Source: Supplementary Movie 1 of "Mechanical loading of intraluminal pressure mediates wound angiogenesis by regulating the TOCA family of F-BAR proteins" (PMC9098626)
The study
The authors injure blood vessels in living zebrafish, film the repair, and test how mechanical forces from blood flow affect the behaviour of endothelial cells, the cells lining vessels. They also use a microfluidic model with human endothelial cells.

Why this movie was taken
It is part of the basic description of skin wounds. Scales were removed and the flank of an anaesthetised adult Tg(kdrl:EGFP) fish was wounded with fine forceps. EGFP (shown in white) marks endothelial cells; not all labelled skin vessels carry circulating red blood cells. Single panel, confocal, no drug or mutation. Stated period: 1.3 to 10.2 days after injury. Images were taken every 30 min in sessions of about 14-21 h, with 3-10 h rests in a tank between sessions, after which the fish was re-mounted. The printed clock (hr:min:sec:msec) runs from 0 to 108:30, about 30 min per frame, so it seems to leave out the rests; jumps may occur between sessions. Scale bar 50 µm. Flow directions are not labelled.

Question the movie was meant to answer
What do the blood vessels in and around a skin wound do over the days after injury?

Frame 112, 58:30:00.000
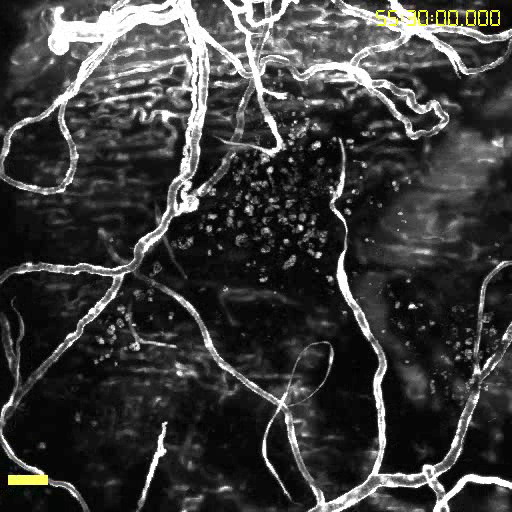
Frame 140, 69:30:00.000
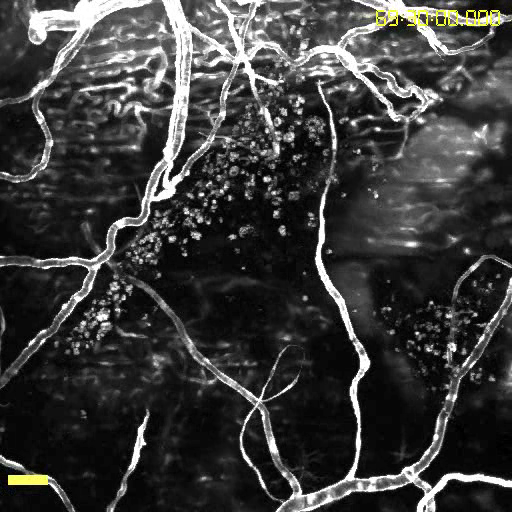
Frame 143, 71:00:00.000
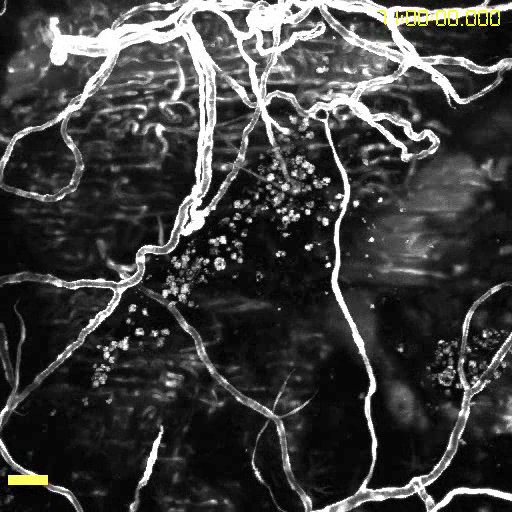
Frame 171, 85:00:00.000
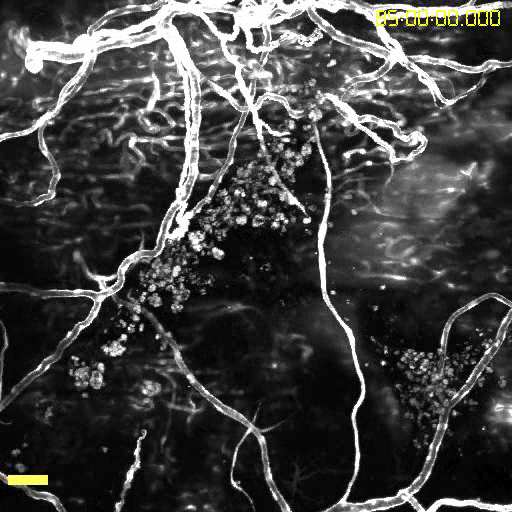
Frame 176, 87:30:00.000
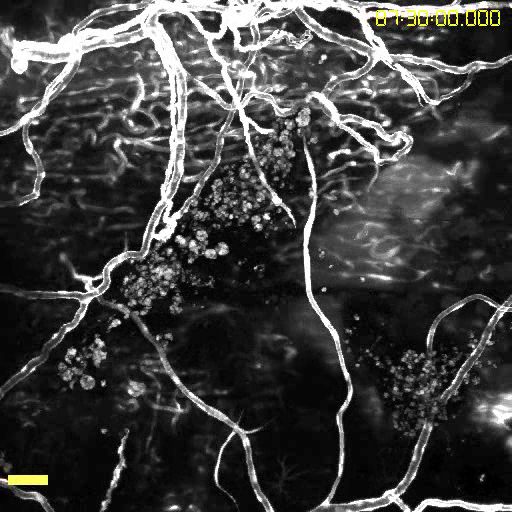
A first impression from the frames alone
The long vessel stayed narrow after its first connection and widened only around the upper stump's connection. Its base narrowed from about 8 to 4-5 µm while blind. It had joined the upper-margin vessel by frame 141, yet was still about 5.6 µm at 101:00. It reached nearly 9 µm only by 103:30, when the upper stump was seen joined. One inference is that the first join had no open lumen, or linked two points of similar pressure, so it drove little flow; the stump may then have supplied a higher-pressure inlet. That would make calibre depend on circuit pressure difference and not on anatomical connection alone. Flow was not measured, and the widening crosses a re-mounting.

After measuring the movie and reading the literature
Late widening was neither sudden nor unique
A regrowing skin vessel thinned as a blind end and had partly recovered before a second vessel joined it, and its later jump in width was matched in two of five other vessels measured, so the second connection cannot be singled out as the cause.

What could not be tested comes first: flow is not visible, and the fish rested unfilmed between frames 207 and 208, exactly when the second connection and the large widening occurred. This is one vessel in one fish.

The first reader saw a long regrowing vessel thin, join the upper wound margin, stay thin, and widen only around the time the upper stump joined it. They proposed that the first join carried little flow and the stump supplied a higher-pressure inlet.

The thinning is real. The base fell from 8.8 to 6.4 µm while blind, and to 4.7 µm after contact at frame 141. The contact is visible but then hidden by bright cells until 181. The stump is still separate at 207 and touches at 208.

'Only around the stump's join' is too strong. In 3 of 3 segments the vessel had gained width before that join: the base reached 6.9, mid-stalk 8.1 and upper limb 6.9 µm by 185-189. This gain has limits. Within 165-175 only mid-stalk rises; the base does not, so its first step crosses two breaks in filming. In 181-189 all three segments rise, but so does the base of the oblique vessel. The long vessel then shrank back to 5.9 µm.

At 207/208 the base widened 1.53-fold. Of five other vessels, two matched it in the segments measured (oblique 1.52; right vessel's lower part 1.69), one was intermediate (left horizontal 1.20) and two were flat (left diagonal 1.06; upper-right 0.92). The right vessel's upper part changed only 1.11-fold. The jump is neither unique to the long vessel nor common to the field. Dimming of the display does not explain it.

My preferred account is ordinary: blind vessels thin, connected ones recover, and circulation differed after the rest. The cause is inferred from the anaesthesia and rest schedule and from the paper's flow-arrest data in larvae. Against it, earlier re-mountings gave no common jump, base/left diagonal rose from 0.66 to 0.90, and at frame 218 the base stayed wide while the oblique vessel narrowed. A contribution from the stump, perhaps through the shared bottom trunk, remains possible; I give it about 25%.

Supplementary Fig. 1a shows this wound without measuring calibre or marking this join. That flow rather than connection sets calibre is known from zebrafish brain. Neither of two other movies shows the two-step pattern, but both are sparse.

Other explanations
B. The stump's join supplied a better inlet (first reader's idea), perhaps raising pressure in the bottom trunk and vessels attached to it: about 25%. FOR: the join falls in the same gap; the vessels that jump most (base, right lower, and the oblique vessel, which met the trunk in frames 112-140) lie on that side, while left and upper-right vessels change little; base/left diagonal rises; the base stays wide at 218. AGAINST: substantial gain before the join; the upper limb above the join also widens x1.33; the part just below the join widens least (x1.27). Flow directions are unlabelled, so the circuit cannot be resolved.
C. Gain, focus or magnification at re-mounting as sole cause: about 5%. FOR: the display dims at 208. AGAINST: the brightening test, the stub, and vessels that stay flat.
D. Delayed lumen opening at the first join: compatible with A or B, not scored separately. FOR: thinning continues after contact; Movie 3's widening also lags. AGAINST: the join is hidden in 146-180, and saturation prevents reading a lumen.
E. Tissue contraction or a change of shape: about 5%. FOR: vessels are more tortuous at 208. AGAINST: not measured; the stub did not thicken.

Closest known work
Nearest: PMC3419171 (opened, passages). In larval zebrafish brain, flow falls before a connected segment thins (12 of 12), and bead obstruction thins and prunes segments (7 of 7). Same: calibre follows flow, not connection alone. Differs: developing brain with flow measured.
PMC3795766 (opened, passages): joining of a sprout reroutes flow and the less perfused neighbour is pruned. Differs: embryonic eye.
PMC9098626, the source (opened): injured vessels fed from upstream shrink and re-expand with flow. Differs: larval blind ends, hours.
PMC4788458 (opened): in adult zebrafish low-dose tricaine lowers heart rate by about 19% in 20 min. Differs: another anaesthetic, no skin calibre.
PMC6028026 (opened, passages): wound vessels join and later resolve; no two-step calibre rule in the passages read.
Left as new: at most one adult skin vessel followed through thinning, contact and partial recovery, without flow data.

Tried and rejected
My first version called the 207/208 jump field-wide and an artefact. A stricter re-measurement found only 2 of 5 other vessels matching it, so that claim is withdrawn. I also withdrew the claim that the base began widening within the session at frame 170: rho -0.05. The first tracing pass gave unreliable widths for wide hollow vessels and was replaced. The central dip was dropped as a test of an open lumen because the vessel is saturated in much of the movie. Right branch, bottom trunk and left loop traces failed and were not counted.

